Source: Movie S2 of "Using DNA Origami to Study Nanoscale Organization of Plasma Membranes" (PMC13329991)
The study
The authors attach fluorescent DNA origami "pegboards" (about 60 x 60 x 6 nm) to the plasma membrane of living cultured mouse embryonic fibroblasts. Handles on the origami pair with DNA-tagged two-chain lipid anchors inserted in the outer leaflet. Single-particle tracking is used to probe membrane organization.

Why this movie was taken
It is part of a comparison of designs with different handle number and arrangement. This one is the "packed" 8-handle design, with handles within 3.5 x 21.6 nm. Single grayscale fluorescence panel: the signal is ATTO594 on streptavidin bound to the origami, so bright spots report origami. The cell membrane dye (6-FAM) is not indicated as shown, and no tracks are drawn in the frames supplied. Printed clock 0.00 to 10.00 s, 501 frames (about 20 ms each by that clock). Scale bar 10 µm.

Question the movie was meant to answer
How do individual origami of this design behave on the cell membrane over time, and do they move or stay in place?

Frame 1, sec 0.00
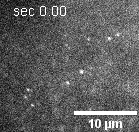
The plasma membrane of a living mouse fibroblast is a fluid lipid bilayer, underlain by a cortical actin meshwork and studded with proteins tied to it. Work in other cells suggests that this meshwork and its anchored proteins hinder even outer-leaflet lipids, which never touch actin directly. Here each DNA origami sits on the outer face, held by two-chain lipid anchors whose DNA tags pair with its handles. Up to eight anchors can be gathered within 3.5 x 21.6 nm, so the plate should drag a tight lipid patch through the leaflet. Its path will report how freely such a patch moves: steady wandering would mean open diffusion, whereas jitter in one place would mean confinement or immobilization.

At this moment the origami are sparse, with about eight distinct ATTO594 spots, mostly microns apart, so many can probably be followed individually. Three lie close together in one area, and fainter spots barely exceed the background. The brightness differences may reflect dye or streptavidin number, focus, or two origami closer than the optical limit; each spot's width is set by diffraction, not by the plate. The diffuse haze is probably cellular or out-of-focus fluorescence, and no cell border is clear. One frame cannot yet separate mobile origami from fixed ones, or membrane-bound from glass-stuck ones.

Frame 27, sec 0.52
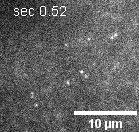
The origami already differ in mobility: two are held while the others creep or wander, so plates of the same eight-handle design meet different local conditions. The brightest plate and its nearest isolated neighbour jitter by only 0.03–0.05 µm, about the localization error here. They may be held at a membrane site coupled to the cortex, caught in a pit, or simply stuck to glass. Two other isolated plates also end within about 0.1–0.2 µm of where they began, but they jitter roughly twice as much, so they are probably creeping through the leaflet rather than fixed.

Others drift further. In the cluster of three, the outermost origami has moved about 0.6 µm, and its two neighbours have rearranged, though their identities could have swapped. Elsewhere, two origami approach from about 1.5 to 0.7 µm apart, which random motion alone could produce. Such displacements suggest diffusion of the order of 0.1 µm²/s, a rough guess from few steps.

A spot now seen about 1 µm from the brightest origami, first visible a few hundredths of a second earlier, could be a fast-moving membrane-bound origami or an unbound one crossing focus.

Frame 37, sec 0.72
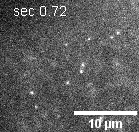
The mobile origami keep diffusing while the brightest plate and its neighbour stay within about 0.05 µm, so firm holding now extends over 0.7 s. The other two isolated plates shift about 0.15 µm, as slow creeping would give. The two plates that had approached are separating again, to about 1.3 µm, mainly because one moves about 0.45 µm by 0.70 s while its partner barely shifts. That fits a chance encounter in the leaflet rather than binding, and hints at a few tenths of a µm²/s for the mover, from one displacement.

In the cluster of three, two origami converge into one brighter spot, probably overlapping below the optical limit, though one may have left; the third drifts about 0.3 µm away.

The faint companion beside the brightest origami blurs into haze by 0.58 s; a sharp plate then appears at 0.70 s on the other side, about 1.1 µm away. If this is one plate, it crossed about 2 µm in under 0.2 s, implying several µm²/s. That is faster than expected for a multi-anchored plate, so an unbound origami gliding near the surface before landing, or successive visitors, seems likelier.

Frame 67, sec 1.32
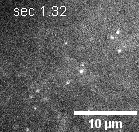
Some origami switch abruptly from moving to being held, so mobility depends on where a plate is at each moment as well as on its design. The plate that had just moved away from its partner stops at 0.70 s: its jitter falls from over 0.1 µm to 0.04–0.05 µm, the localization error, and stays there for 0.6 s. Capture in a pit, binding to a cortex-linked protein, or contact with glass could do this. Its partner, about 1.3 µm away, jitters nearly twice as much and probably still creeps. The plate that appeared at 0.70 s beside the brightest origami has also stayed within about 0.05 µm, so it landed and was held at once.

In the former trio, the merged spot resolves into two origami that separate steadily to about 1.4 µm, so they had overlapped without lasting binding. Their net moves, 1.0 and 0.7 µm, suggest roughly 0.2–0.4 µm²/s.

One slowly creeping plate is undetected just at the end, by bleaching, blinking or detachment. A spot appears 5 µm away, too far for membrane diffusion in 0.1 s, so it is probably another origami.

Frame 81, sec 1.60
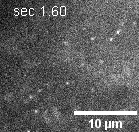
Held and moving origami still lie side by side. In the pair that had stayed 1.3 µm apart, the captured plate remains within about 0.05 µm while its partner slips roughly 0.35 µm away, widening the gap to 1.6 µm. Slow diffusion near 0.1 µm²/s would carry a plate about this far in 0.28 s, so the slip needs no escape from a trap. In the former trio, one member stays within roughly 0.15 µm while the other wanders, so their gap narrows to about 1.1 µm and then opens to 1.7 µm. Different numbers of engaged anchors, or local obstacles, could set these differences.

The plate that vanished earlier is back near its old site by 1.36 s, which favours blinking over detachment, and it then drifts about 0.3 µm. The newcomer 5 µm away is gone by then, so it was probably a brief visitor.

The brightest origami holds its place until 1.58 s and is gone at 1.60 s, as its held neighbour fades. Blinking, bleaching or unbinding could explain this loss; it gives no evidence of lateral movement.

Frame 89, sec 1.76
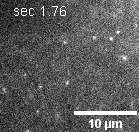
Mobility still varies from plate to plate on the same membrane. In the former trio, one origami keeps drifting the same way for about 0.7 µm in 0.16 s, while the slower member jitters within about 0.15 µm, so their gap widens from 1.7 to 2.1 µm by 1.74 s. That step suggests roughly 0.5 µm²/s, though one run of steps is weak evidence and chance alone can make diffusion look directed. The slower member is missing in the last frame, too soon to tell a blink from bleaching or detachment.

The captured plate of the other pair has not moved, and its partner stays about 1.4–1.6 µm away; slow diffusion would shift it little in this time, so this is no sign of new trapping. A third plate beyond them shifts about 0.3 µm toward the pair after 1.70 s.

A broad, blurred spot appears at 1.74 s and jumps about 0.5 µm in 20 ms. That implies several µm²/s, too fast for a well-anchored plate, so it is probably an unbound origami passing near the cell.

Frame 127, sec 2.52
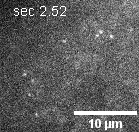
The origami now separate into held, slow and fast classes, which is easier to explain by differences between plates or sites than by frequent switching. One plate beside the former pair stays within about 0.15 µm until 2.02 s, then creeps roughly 0.6 µm. Such pauses and slips are expected of plain slow diffusion at under 0.1 µm²/s, so they do not by themselves show confinement. A faint plate at the far left, by contrast, keeps to one site within about 0.05 µm, as a truly held plate would.

The slower member of the former trio is back at 1.78 s, so its loss was a blink or a missed detection; it then drifts about 0.5 µm, while its mobile neighbour travels 1.5 µm over the interval (roughly 0.8 µm²/s from one displacement).

The captured plate of the former pair is lost after 1.80 s without leaving its site. A plate appears nearly 2 µm away on the partner's other side at 1.80 s, while the captured one still shines, so it is a different origami, probably just landed. It approaches the creeping plate to 0.8 µm, without evidence of binding.

The broad visitor is gone by 1.88 s, consistent with an unbound origami.

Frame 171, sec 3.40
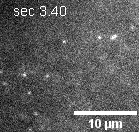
A very bright mobile signal, probably a clump, visits the upper group while the anchored origami keep their usual pace. It appears beside the close pair at 2.56 s, sharpens and fades repeatedly as it wanders about 1 µm, and reaches the third plate of the group by about 3.1 s. The bright elongated spot there at 3.40 s is therefore probably that plate overlapped by the clump. Repeated loss of focus suggests that the clump is loosely attached or hovering above the membrane.

The close pair keeps its spacing of about 0.8 µm until 2.96 s, and one member is lost by about 3.1 s, so lasting binding between them is unsupported.

Two plates elsewhere stay within about 0.05 µm throughout, held by the membrane or by glass, while two others jitter over 0.2–0.4 µm, as slow diffusion would give. The fast plate between two of them travels 2.2 µm by 2.96 s in small steps, then stays within about 0.8 µm until 3.40 s. Chance runs this long are plausible for one plate diffusing at about 0.5 µm²/s, so neither a very fast state nor a trap is needed. It may be held by few of its possible anchors.

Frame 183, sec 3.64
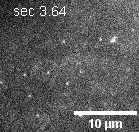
The bright visitor keeps meeting and leaving a plate of the upper group, so the two are not rigidly linked. Their overlapping signals stretch apart to roughly 0.6–0.9 µm at about 3.5 s and merge again by 3.56 s. The brighter, broader and more mobile partner is probably the clump, and the plate beside it stays within about 0.2 µm. A loose tether or a shared membrane compartment could keep them close, but chance return is also possible over 0.24 s.

Three plates elsewhere shift about 0.45–0.6 µm in different directions, while two others stay within roughly 0.05 µm and a third within about 0.15 µm. The differing directions and the unmoved plates rule out shared drift of the sample, and the movement makes permanent glass attachment unlikely for the plates that moved. It suggests roughly 0.2–0.4 µm²/s, from single displacements.

A faint plate stays within about 0.1 µm from 3.44 s. It sits within 0.15 µm of the site where the brightest origami was held until 1.58 s. Either that plate has come back from a dark or unfocused state after shedding dyes, or the same site has captured another. Spots seen near it only briefly are probably passing origami.

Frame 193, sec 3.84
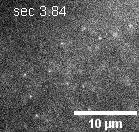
Most membrane-bound origami remain slow, while the bright compound spot comes apart and disappears. Two plates end within about 0.05 µm of where they began, still held. The fast plate of the left-hand area wanders about 0.55 µm and comes partway back, ending nearly 0.4 µm away, as free diffusion over so short a time would allow. The outermost plate of the upper group drifts about 0.75 µm over 0.2 s (roughly 0.7 µm²/s from one displacement).

The bright spot is over 1 µm long at 3.64 s and changes orientation within 40 ms, so it is probably the clump moving against the plate it had joined. It is dim at 3.74 s, briefly sharp again about 0.5 µm to one side at 3.80–3.82 s, and then fades. The plate that had crept in this place since the start is no longer seen there either. The clump may have carried it off the membrane, or it may have bleached or lost focus at the same time.

The faint plate near the brightest origami's former site is undetected after 3.78 s at times, too recently to distinguish blinking from bleaching or detachment.

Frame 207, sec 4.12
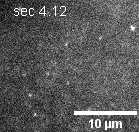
Most origami are held or slow here, and one shows that a dark spell need not mean detachment. In the upper group, a plate stays within roughly 0.2 µm until 3.98 s, is undetected at times until 4.08 s, then returns at the same site by 4.12 s; blinking of a slow plate fits best. The far-left held plate also flickers, dark in one frame and back at its site in the next. Other near-stationary plates are lost after 3.98–4.02 s, too recently to interpret.

The fast plate of the lower group lingers until 3.94 s, then shifts about 0.4 µm, while its neighbours move less than 0.3 µm. A pause of 0.1 s is expected by chance for a plate already seen to wander over microns, so this is not evidence of a trap being broken.

A very bright origami signal appears by 3.94 s, moves about 0.4 µm, pauses, moves again and fades by 4.10 s, probably a clump briefly touching the cell. The bright spot at 4.12 s lies over 8 µm away, too far even for free diffusion. It is probably another clump, perhaps the blurred object already nearby coming into focus.

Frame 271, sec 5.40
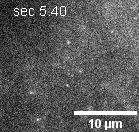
Plates that can be followed throughout drift slowly, at a pace that simple diffusion explains. The top one stays within about 0.1 µm until 4.54 s, then shifts roughly 0.5 µm by 5.18 s. The lowest stays within about 0.3 µm until 4.98 s, then moves about 0.75 µm by 5.40 s. Another on the left ends about 0.5 µm from its start. Over 1.28 s, diffusion at 0.05–0.1 µm²/s, their pace since the movie began, would typically give 0.5–0.7 µm, so no trap has to be invoked. The heavy drag of several lipid anchors could explain this slowness, and obstacles tied to the cortex could add to it.

The central plate is different: it had been fixed within about 0.05 µm, and after about 4.5 s it creeps 0.3–0.4 µm. This argues against rigid glass attachment for it. The directions differ, so sample drift cannot explain the movements.

A new bright plate is held within about 0.05 µm from 4.66 to 5.00 s, and one occupies the same place again from 5.10 s, so it blinked or the site caught a second plate. The far-left held plate fades after 4.8 s without moving. A clump in the upper right dims and is gone by 4.54 s, consistent with brief contact.

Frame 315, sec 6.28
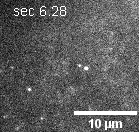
The membrane-bound origami still drift slowly, and several are lost from view. The lowest plate stays within about 0.1 µm until 5.54 s, moves to about 0.85 µm from its start by 5.98 s, then keeps within roughly 0.25 µm. Followed since the start of the movie, it behaves as a slow random walker near 0.09 µm²/s, so capture in successive compartments is not required. Its brightness has also stayed steady, so bleaching is not dimming every plate.

The left-hand plate nearly doubles in brightness at about 5.46 s, is undetected from 5.56 s, and is back, equally bright, about 0.3 µm away at 5.98 s, where it holds. A second plate may have joined it, or it moved into better focus; the matching brightness favours a dark or unfocused spell over an unrelated arrival. The top plate jitters within about 0.3 µm, fades and is missing from 6.0 s. The central one is last detected at about 5.9 s, near its old site. Bleaching, blinking or unbinding could explain either loss.

Two origami signals about 1.1 µm apart appear at 6.24–6.28 s, one exceptionally bright and probably a clump. Neither has a plausible precursor nearby at 6.14 s, so arrival from solution fits better than membrane diffusion; whether they stay is unknown.

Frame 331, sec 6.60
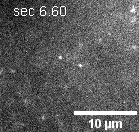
The two origami signals that appeared together behave differently, so reaching the cell surface does not guarantee being held. The exceptionally bright one is gone by 6.30 s, after less than 0.1 s, which fits a clump that touched without anchoring. Its companion stays within about 0.05 µm through 6.60 s. It was held firmly from its first appearance, either by the membrane or by exposed glass.

Two faint plates in the upper right, about 2 µm apart, have been followed since 5.2–5.8 s and belong to the slowly diffusing population. One creeps about 0.45 µm toward the other over the interval, while the other jitters within roughly 0.3 µm. Brighter signals near them come and go, as passing or weakly anchored origami would.

The bright established plate on the left shifts less than about 0.2 µm until 6.54 s, then is missing at 6.60 s; blinking, bleaching and unbinding all remain possible. A new plate at 6.58–6.60 s lies about 7 µm from it, far too distant for membrane diffusion in that time, so it is almost certainly a different origami.

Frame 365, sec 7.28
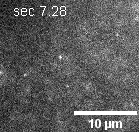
Some origami are held firmly while the slow walkers nearby are lost, so the membrane or the glass beneath it keeps offering places where a plate stays. Of the two bright plates about 3.4 µm apart at 6.60 s, one stays within about 0.05 µm for the whole 0.68 s, at the localization error. This fits firm coupling to the cortex, capture in a pit, or glass attachment. The other is lost after 6.70 s, without a trace of lateral movement.

A plate to its left, detected from 6.86 s, also holds within about 0.05 µm, at the same far-left site that was occupied until 4.8 s. The site has kept its place throughout, so either one plate has come out of a dark spell or another has been caught there. A plate lower in the field is held from about 7.0 s.

Of the faint upper-right pair, one creeps about 0.5 µm and is lost after 7.12 s. The other moves further toward it and is lost after 6.68 s; a plate appears about 1.7 µm from that last position at 6.90 s and stays. One plate covering this would need about 3 µm²/s, so a separate arrival is likelier. The lowest plate, followed since the start, drifts about 0.6 µm and disappears after 7.14 s.

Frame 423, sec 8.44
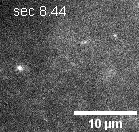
Two held origami are lost where they sit, leaving one clear plate by 8.24 s, and the two losses look different. The bright central plate stays within about 0.05 µm for more than 1 s, but dims stepwise from about 7.5 s and is gone after 7.84 s, as expected if its several ATTO594 dyes bleach in turn; slow loss of focus could look similar. The plate at the far-left site does not dim gradually. It peaks in brightness at 7.60 s, drops by 7.66 s, and flickers weakly at the same site around 8.0–8.2 s, so it is probably blinking or partly out of focus rather than gone.

The upper-right plate survives. It jitters within about 0.3 µm, brightens, and ends roughly 0.4 µm from its start after 1.16 s. Such slow movement argues against rigid glass attachment.

A very bright clump sharpens and blurs beside the far-left site from 7.68 to 7.92 s, and a similar one comes into focus there by 8.40 s. It is probably the same clump hovering above the membrane. A new elongated signal in the upper field at 8.44 s could be one moving plate or two close together.

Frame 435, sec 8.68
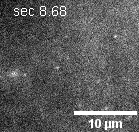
Origami are again held while a clump moves freely nearby, which contrasts held plates with unanchored material. The exceptionally bright signal fades into a broad blur by 8.52 s, sharpens brilliantly at 8.64 s, then broadens again at 8.68 s, about 1.3 µm from its position at 8.44 s. Repeated passage through focus fits a clump wandering above the membrane rather than bound to it. Its net shift suggests roughly 2 µm²/s, about what an aggregate of around 0.1 µm radius would do in medium.

A plate newly seen at 8.52 s in the middle of the field is undetected at 8.56 s, then back at 8.60 s. It stays within about 0.2 µm to the end, consistent with landing and a brief blink. A fainter one beside the clump is back at the far-left site, within about 0.05 µm of where a plate sat until 7.66 s. It keeps its place while the clump moves past, so it is held.

The established upper-right plate stays within about 0.2 µm, dimming but not leaving. The elongated signal is gone by 8.48 s, so it was probably passing or weakly anchored.

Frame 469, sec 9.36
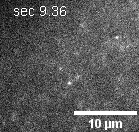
Held and slowly moving origami now lie side by side, and one plate passes from moving to held. A plate about 5 µm from the upper-right one shifts roughly 0.5 µm by 8.98 s and then stays within about 0.05–0.1 µm. That fits capture at a membrane site, although two different plates could give the same picture. The far-left plate keeps its site through most of the interval, flickering on and off, so its dark spells are blinks or loss of focus rather than departures.

The upper-right plate can be followed throughout and ends only 0.3 µm from its start after 0.68 s. The middle plate stays within about 0.3 µm, dims to near background from 9.02 to 9.24 s, and is about 0.5 µm from its start by 9.36 s. Slow diffusion explains both.

Around the upper-right plate, a second origami appears about 0.75 µm away near 9.0 s and again on a different side near 9.2 s; none is clear at 9.36 s, so nothing indicates binding. Another about 2 µm off keeps its site from 9.14 to 9.24 s, then moves away or is lost.

The plate below the middle one holds until about 9.1 s; a brighter one lies about 0.5 µm away at 9.36 s, a return or a new arrival. The clump sharpens once more and is gone by 9.02 s, consistent with leaving focus.

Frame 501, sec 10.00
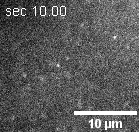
The movie ends with held and slowly diffusing origami still side by side. The upper-right plate creeps only about 0.4 µm in 0.64 s. Over the 3 s since it appeared it has moved at only about 0.04 µm²/s, the slow end of the mobile plates. The middle plate stays within about 0.3 µm until 9.78 s, then moves roughly 0.6 µm by 10.00 s (about 0.4 µm²/s from one displacement). Escape from a weak compartment could explain that slip, but a slow random walk does too.

The far-left site is occupied again from 9.54 s, by a dim plate held within about 0.05 µm. It is the same place that held a plate through much of the movie, so it is not a new site. The plate captured about 5 µm from the upper-right one holds its place until 9.86 s, and a fainter one about 1.9 µm from the middle plate recurs near one spot. The bright plate below the middle one is already missing at 9.46 s, so it was probably a brief visitor. Others near the upper-right side show only momentarily.

Overall, this packed design shows mixed mobility, but without cortex perturbation or other designs, the cause remains open.

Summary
DNA origami ride the outer leaflet of a mouse fibroblast membrane, each held by up to eight lipid anchors packed into one small patch. Their motion reports how freely that patch slides. Three kinds of behaviour run through the movie. Held plates jitter by only 0.03–0.05 µm, the localization error (the brightest from 0.00 to 1.58 s, a central one at 6.58–7.84 s). Slow plates creep at about 0.04–0.13 µm²/s; one, followed from 0.00 to 7.14 s, walks about 3 µm in all. A few move at about 0.4–0.5 µm²/s, including one that ran 2.2 µm by 2.96 s. One clear switch occurs at 0.70 s, when a moving plate stops dead for 1.1 s. Very bright signals, probably clumps, wander in and out of focus (2.56–3.8, 3.94–4.10, 4.44–4.52, 6.24–6.28, 7.68–7.92 and 8.40–9.0 s). Clear plates fall from about eight or nine to three or four, mostly after 4 s, through bleaching, detachment or loss of focus.

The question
Origami of this packed design do both: some are fixed, most creep slowly and a few wander over microns. Roughly a third of tracks lasting at least 0.4 s are fixed, though some are repeat visits to one site. The movie answers partly. The pauses and slips of nearly all slow plates are no greater than simple diffusion would give, so the movie does not show that they hop between traps. In other work, lipids in another cell line crossed compartments about 0.1 µm wide in about 10 ms [PMC12597221]; such hops would be hidden here at 20 ms per frame and could be part of the slow pace. Holding for a second needs a stronger trap, or glass. Unmoved sites rule out sample drift. The movie cannot separate held plates from glass-stuck ones or show what handle packing contributes; no membrane or cortex marker is shown.

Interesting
First, some sites are used repeatedly. A far-left site is occupied within about 0.1 µm for much of 0–4.8, 6.9–7.7 and 8.5–10.0 s, and a faint plate returns within 0.15 µm of the brightest plate's site from about 3.4 s. I am confident of the recurrence, not the cause: one blinking plate, or a site that captures several. Imaging clathrin, caveolin and actin, with a cell-free glass control, would help.

Second, held and slow plates differ more than tenfold in mobility, with few switches between them. Held plates may be in pits, bound to cortex-linked proteins or touching glass. My confidence is moderate. Disrupt actin, vary anchor number, and image the upper cell surface, away from glass.

Third, held plates often disappear at their sites. The central plate dims stepwise (7.5–7.84 s), as bleaching would, while the far-left one drops suddenly and returns. A long-lived slow plate keeps steady brightness for 7 s, so bleaching is not uniform. Vary laser power, add a second dye, and test whether a surface quencher still reaches the plates.

